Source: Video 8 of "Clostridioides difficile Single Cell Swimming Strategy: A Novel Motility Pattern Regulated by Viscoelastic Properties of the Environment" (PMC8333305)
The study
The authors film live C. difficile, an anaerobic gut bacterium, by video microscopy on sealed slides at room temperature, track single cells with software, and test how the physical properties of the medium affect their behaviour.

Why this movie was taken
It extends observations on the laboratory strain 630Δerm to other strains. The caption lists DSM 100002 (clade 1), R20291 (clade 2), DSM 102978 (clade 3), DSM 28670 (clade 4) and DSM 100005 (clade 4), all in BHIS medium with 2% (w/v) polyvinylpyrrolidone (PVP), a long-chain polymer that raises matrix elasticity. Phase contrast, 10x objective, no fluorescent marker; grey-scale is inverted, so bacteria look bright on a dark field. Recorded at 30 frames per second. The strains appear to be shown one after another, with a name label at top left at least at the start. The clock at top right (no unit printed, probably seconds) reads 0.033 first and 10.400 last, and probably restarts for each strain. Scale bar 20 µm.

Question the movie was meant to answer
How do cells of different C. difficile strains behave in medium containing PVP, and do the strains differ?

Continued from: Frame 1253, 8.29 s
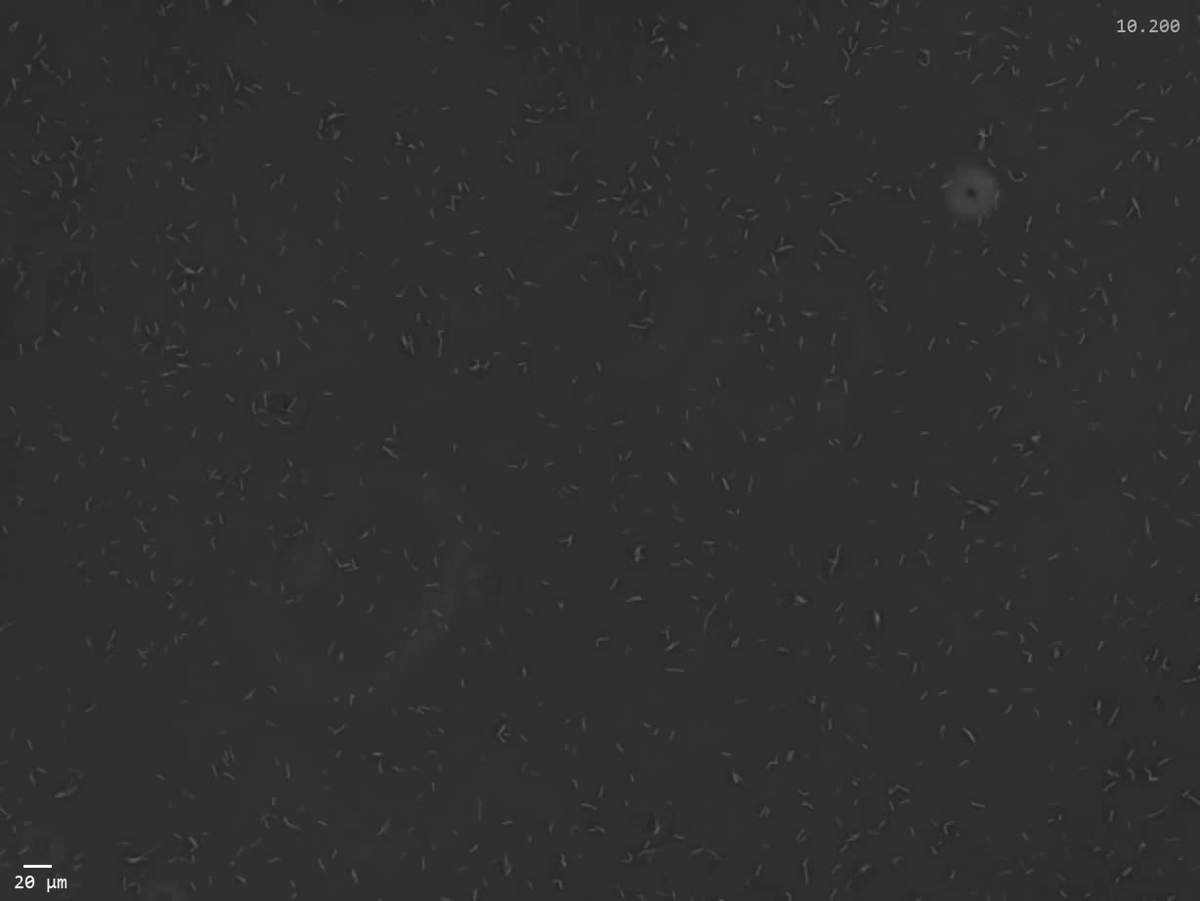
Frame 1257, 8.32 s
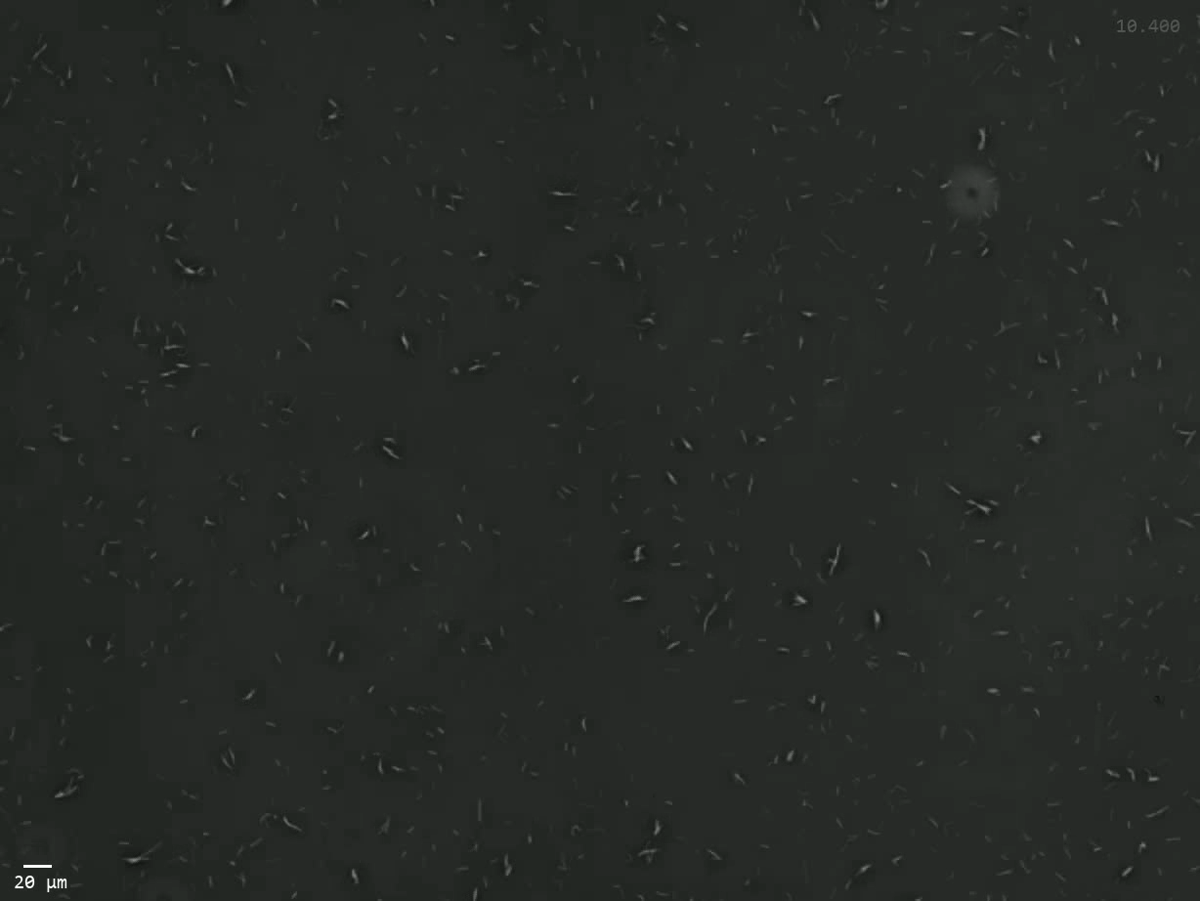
DSM 28670 has almost faded out, and the incoming strain, still unlabelled but DSM 100005 by caption order, is mostly single rods with a modest number of small groups. The cells that strengthen most while the others dim include crossed and wedge-shaped pairs, short rows of rods and small clumps a few cells across. These bright groups stand out first; many fainter single rods lie between them, though some of those may still belong to DSM 28670.

Several contacts are crossed or angled rather than end to end. That suggests cells meeting and sticking along their sides more than daughters left joined after division, though rods overlapping at different depths could look the same. There is still no large network like those of DSM 100002.

The clearest newcomers keep their places and angles over 0.2 s of the clock. Swimming at 10 µm/s would carry a cell only about 2 µm in that time, so their motility remains untested.

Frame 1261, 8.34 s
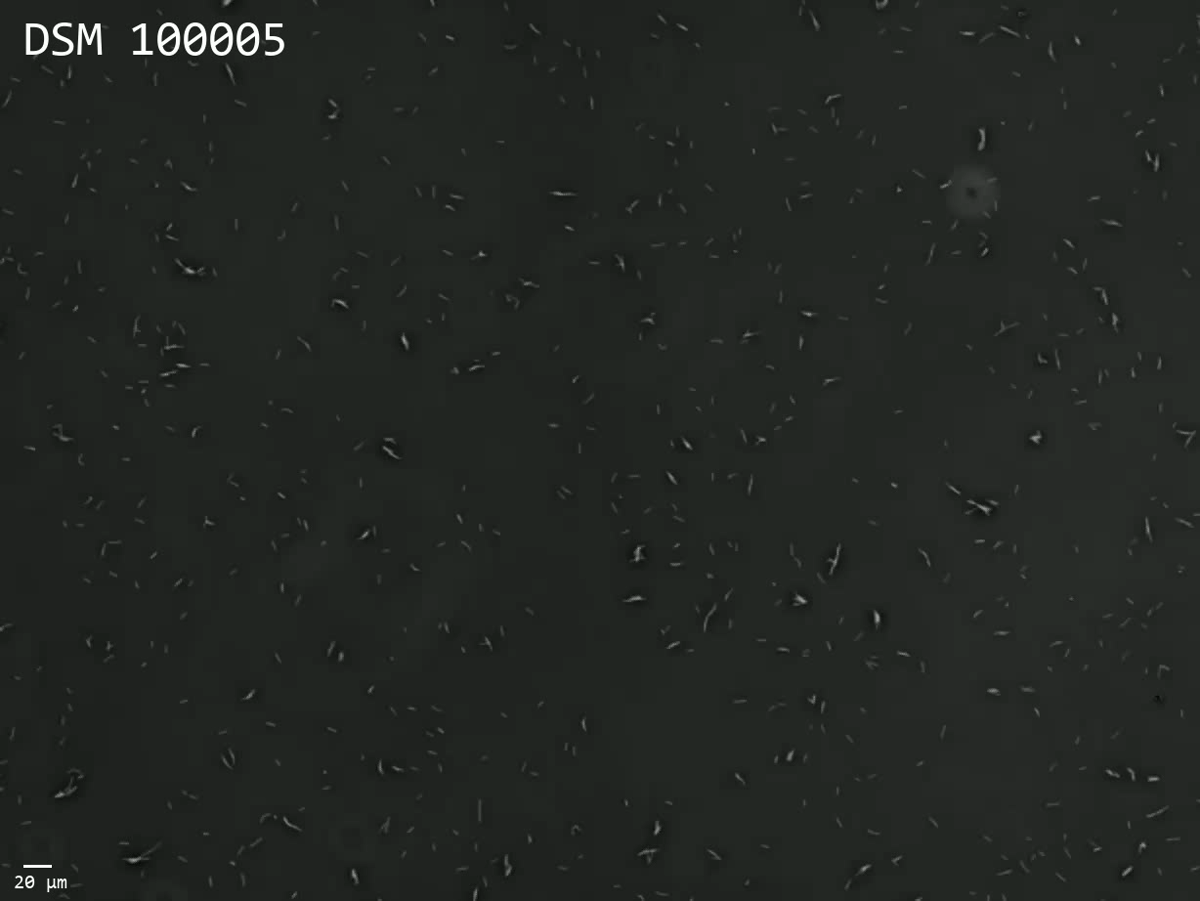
DSM 100005 (clade 4) is now confirmed by its label, and with DSM 28670 gone its organisation can be read: several hundred cells lie mainly as separate short rods, roughly 4–9 µm long, pointing in all directions. Among them are V-shaped and side-by-side pairs and compact clumps of a few cells. Most of the faint rods persist after the older recording disappears, so they belong to this strain.

The small groups suggest limited cell-to-cell adhesion, too weak or too early to build networks like those of DSM 100002. The likeness to DSM 28670 is real in this view, but cannot be assigned to shared ancestry.

The V-shaped pair, the clumps and nearby single rods keep their places over about 0.1 s of recording. A cell swimming at 10 µm/s would move only about 1 µm, so motility remains untested.

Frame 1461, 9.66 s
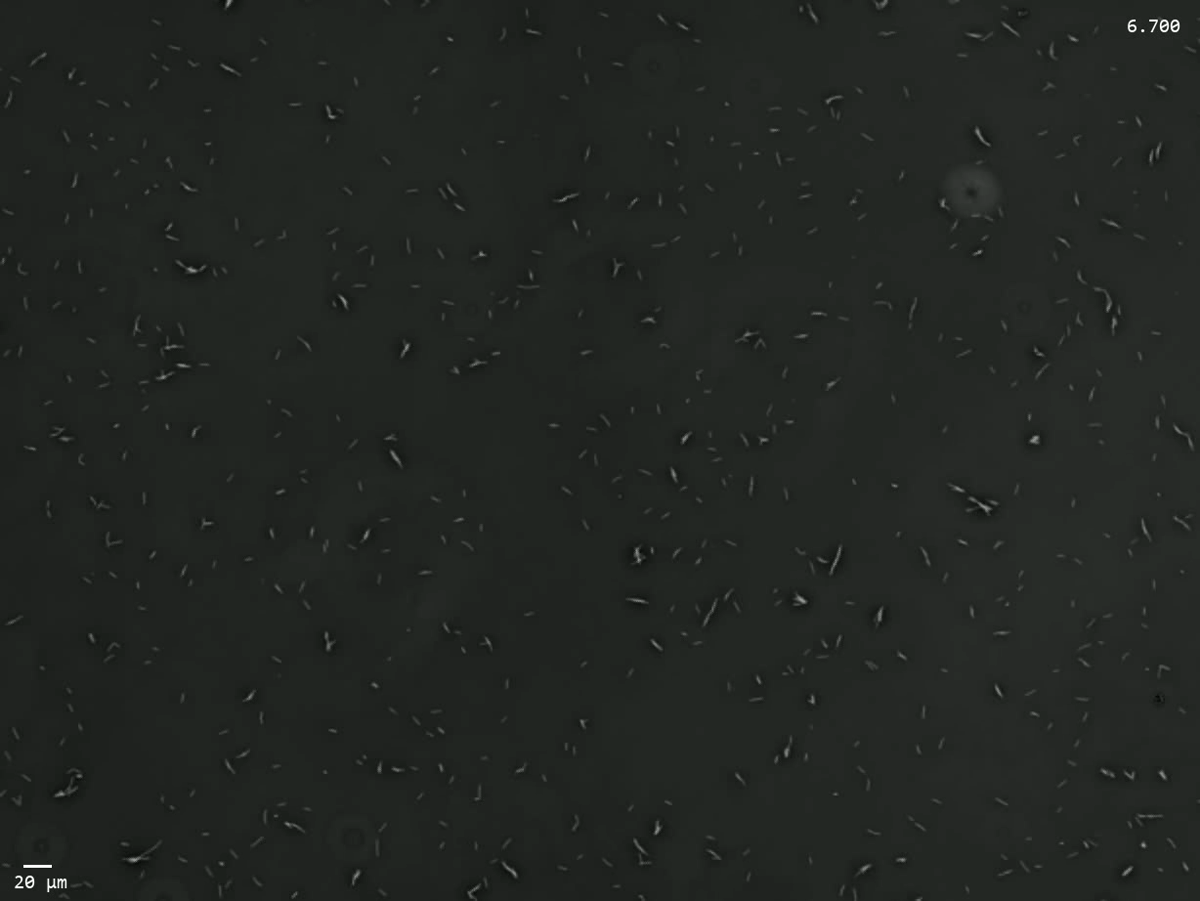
DSM 100005 swims in long, smooth runs, unlike the back-and-forth of the strains before it. About 30% of its single rods and short pairs (158 of 513) move at roughly 6 µm/s along their long axis in all directions, and about half of those tracked do not reverse once in 6.4 s. Their paths are nearly straight, with net displacement almost equal to distance travelled, so close to a hundred rods end more than 20 µm away although they are slower than the R20291 or DSM 102978 swimmers. The others still reverse, at intervals of about 2 s. Runs in every direction past stationary cells mean flagellar thrust, not flow; a motor that rarely switches direction could explain the straightness.

The star-shaped clump, the branched group and several pairs hold their places, so these cells are probably stuck to the glass and bulk drift is negligible. Encounters also remodel small groups: rods gather along one anchored pair until it becomes a bent chain, while a nearby cluster elongates by about 4–6 s and then loosens. Adhesion here therefore seems partly reversible, with swimming probably supplying the collisions. One rod turns through a right angle or more in one sense without leaving its place, as if held at one point; torque from its own flagella or thermal rotation could turn it.

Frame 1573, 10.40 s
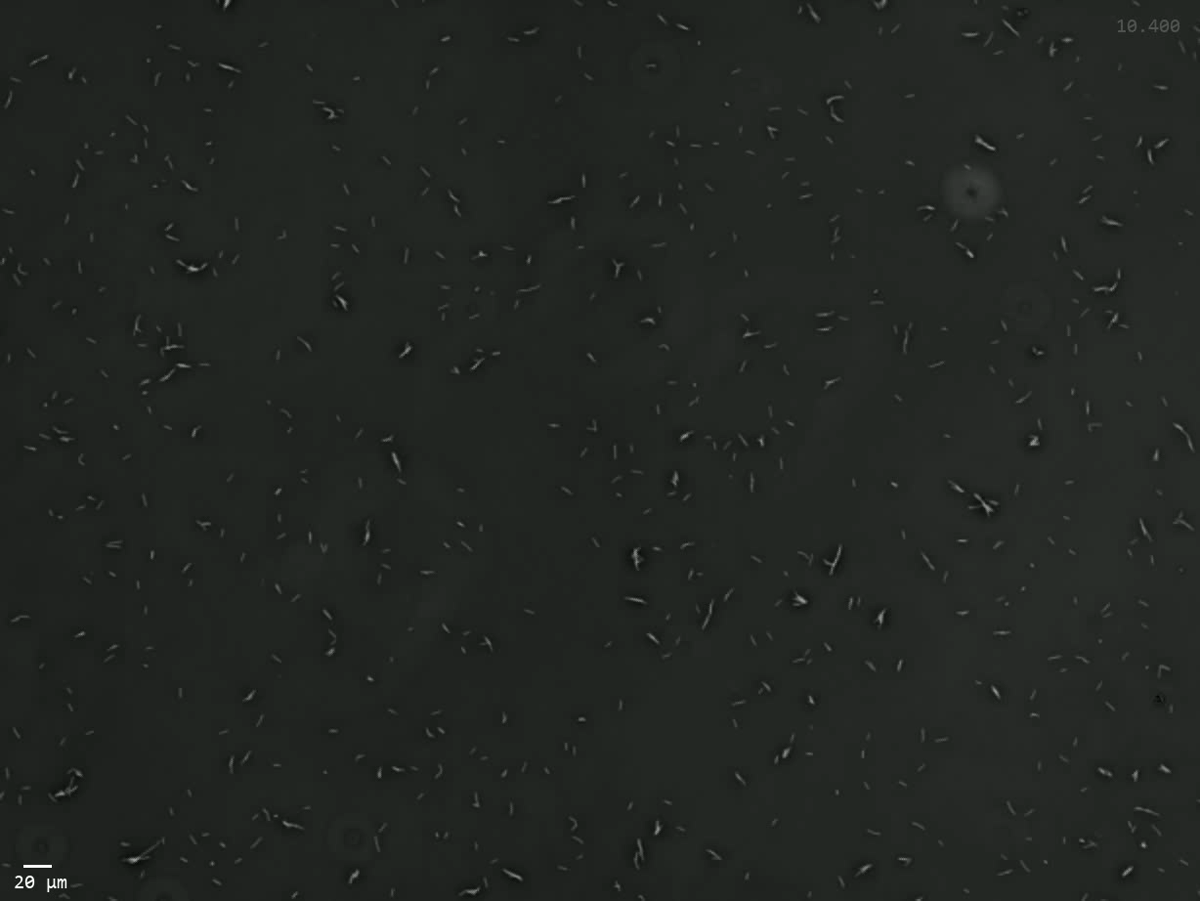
DSM 100005 keeps about 30% of its rods running straight at around 6 µm/s, so that over the last 3 s some thirty cells each gain more than 20 µm, while its anchored cells stay put. Over the full 10 s, a rod that never reverses typically ends about 50 µm from its start. A swimmer of DSM 102978 at nearly twice that speed usually ends nearer home, because it keeps turning back: how often a cell reverses, more than how fast it swims, sets how far it gets.

The small groups go on being remodelled, which strengthens the case for reversible adhesion. The bent chain that had gathered by 6.7 s, about 35–40 µm long, angles at its upper end by about 8.5 s and by 10.4 s has split into a branched upper group and a few lower rods. A side-by-side pair nearby opens into a V over a similar time, as if still held near one end. Flagellar thrust or torque probably pries these contacts apart, though weak bonds and thermal rotation could do so over seconds. The crossed and star-shaped clumps barely shift, so flow is not rearranging the others.

In the paper's companion recording without PVP (Supplementary Movie 1), fewer than 1% of this strain's cells swim by the same measure, so the polymer, and not the strain alone, probably permits these runs.

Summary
*C. difficile* cells swim in PVP in all five strains, along their own long axis and probably by flagellar thrust, while adhesion to neighbours or glass holds the others still. Neither flagella nor adhesins are visible here. Each strain is followed for about 10 s of its own clock; shares below refer to single rods and short pairs.
- DSM 100002 (0.03–2.1 s) forms stable branched networks; about 8% of its free rods swim, at 6–7 µm/s, almost all shuttling back and forth, with one travelling about 70 µm.
- R20291 (2.1–4.2 s) is mostly separate cells; about half swim at around 9 µm/s in zigzags over a slow shared creep.
- DSM 102978 (4.2 to about 6.3 s) has fixed rods, chains and clumps, and about a third of its rods swim at around 11 µm/s with frequent reversals.
- DSM 28670 (to about 8.3 s) is dispersed and mostly fixed; only about 5% swim, at around 8 µm/s.
- DSM 100005 (8.3–10.4 s) has anchored clumps and small groups that assemble and loosen; about a third swim, at around 6 µm/s, many in straight runs.

The abrupt changes of population are dissolves between recordings.

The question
The strains share swimming in PVP but differ in how many cells swim and how they move. In the first three strains nearly all swimmers reverse within 10 s, after runs of 1–2 s, coming back roughly along the same line (1.35–2.01, 3.44–4.10 and 5.52 s). The few swimmers of DSM 28670 mostly do too (8.16 s). About half of the DSM 100005 swimmers never reverse and end some 50 µm away (9.66–10.40 s), although they are the slowest. Arrangement differs as well: branched networks in DSM 100002 (0.03 s), short chains in DSM 102978 (4.20 s), mostly separate rods in the rest.

This movie contains no PVP-free control, but the paper's Supplementary Movie 1 shows the same strains without PVP. Measured the same way, only 0–2.5% of cells swim there in four of the strains; R20291 is too crowded in that film to compare. PVP therefore appears to enable swimming across clades, in agreement with related work (PMC10098170). The comparison rests on one field per strain, and cell density and attachment to the glass also differ between the two films.

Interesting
1. Reversal, more than speed, sets how far a cell gets. DSM 102978 swims nearly twice as fast as DSM 100005, yet most of its cells end nearer their start. I am confident of the tracks; less frequent motor switching in DSM 100005 is a guess. Test by imaging labelled flagella during reversals and by comparing chemotaxis mutants.

2. DSM 100002 networks keep their contacts for 10 s in PVP, but the same strain lies dispersed without it. Polymer depletion acting on this strain's surface could bind them, as could type IV pili, matrix or extracellular DNA; culture differences are also possible. Test with DNase, a pilin mutant, and age-matched cultures diluted out of PVP. The chains of DSM 102978, in contrast, occur with and without PVP, and a joined pair swims and reverses as one body (5.52 s), which favours unsplit daughters.

3. Still and swimming cells share one field in every strain. Flagellar phase variation could explain this, but attachment to glass is at least as likely, especially in DSM 28670, where fixed cells hardly jiggle. Small groups in DSM 100005 that gather and split within seconds (9.66–10.40 s) suggest bonds weak enough for thrust to break. Test by staining flagella, using phase-locked and paralysed-motor strains, and passivating the glass.

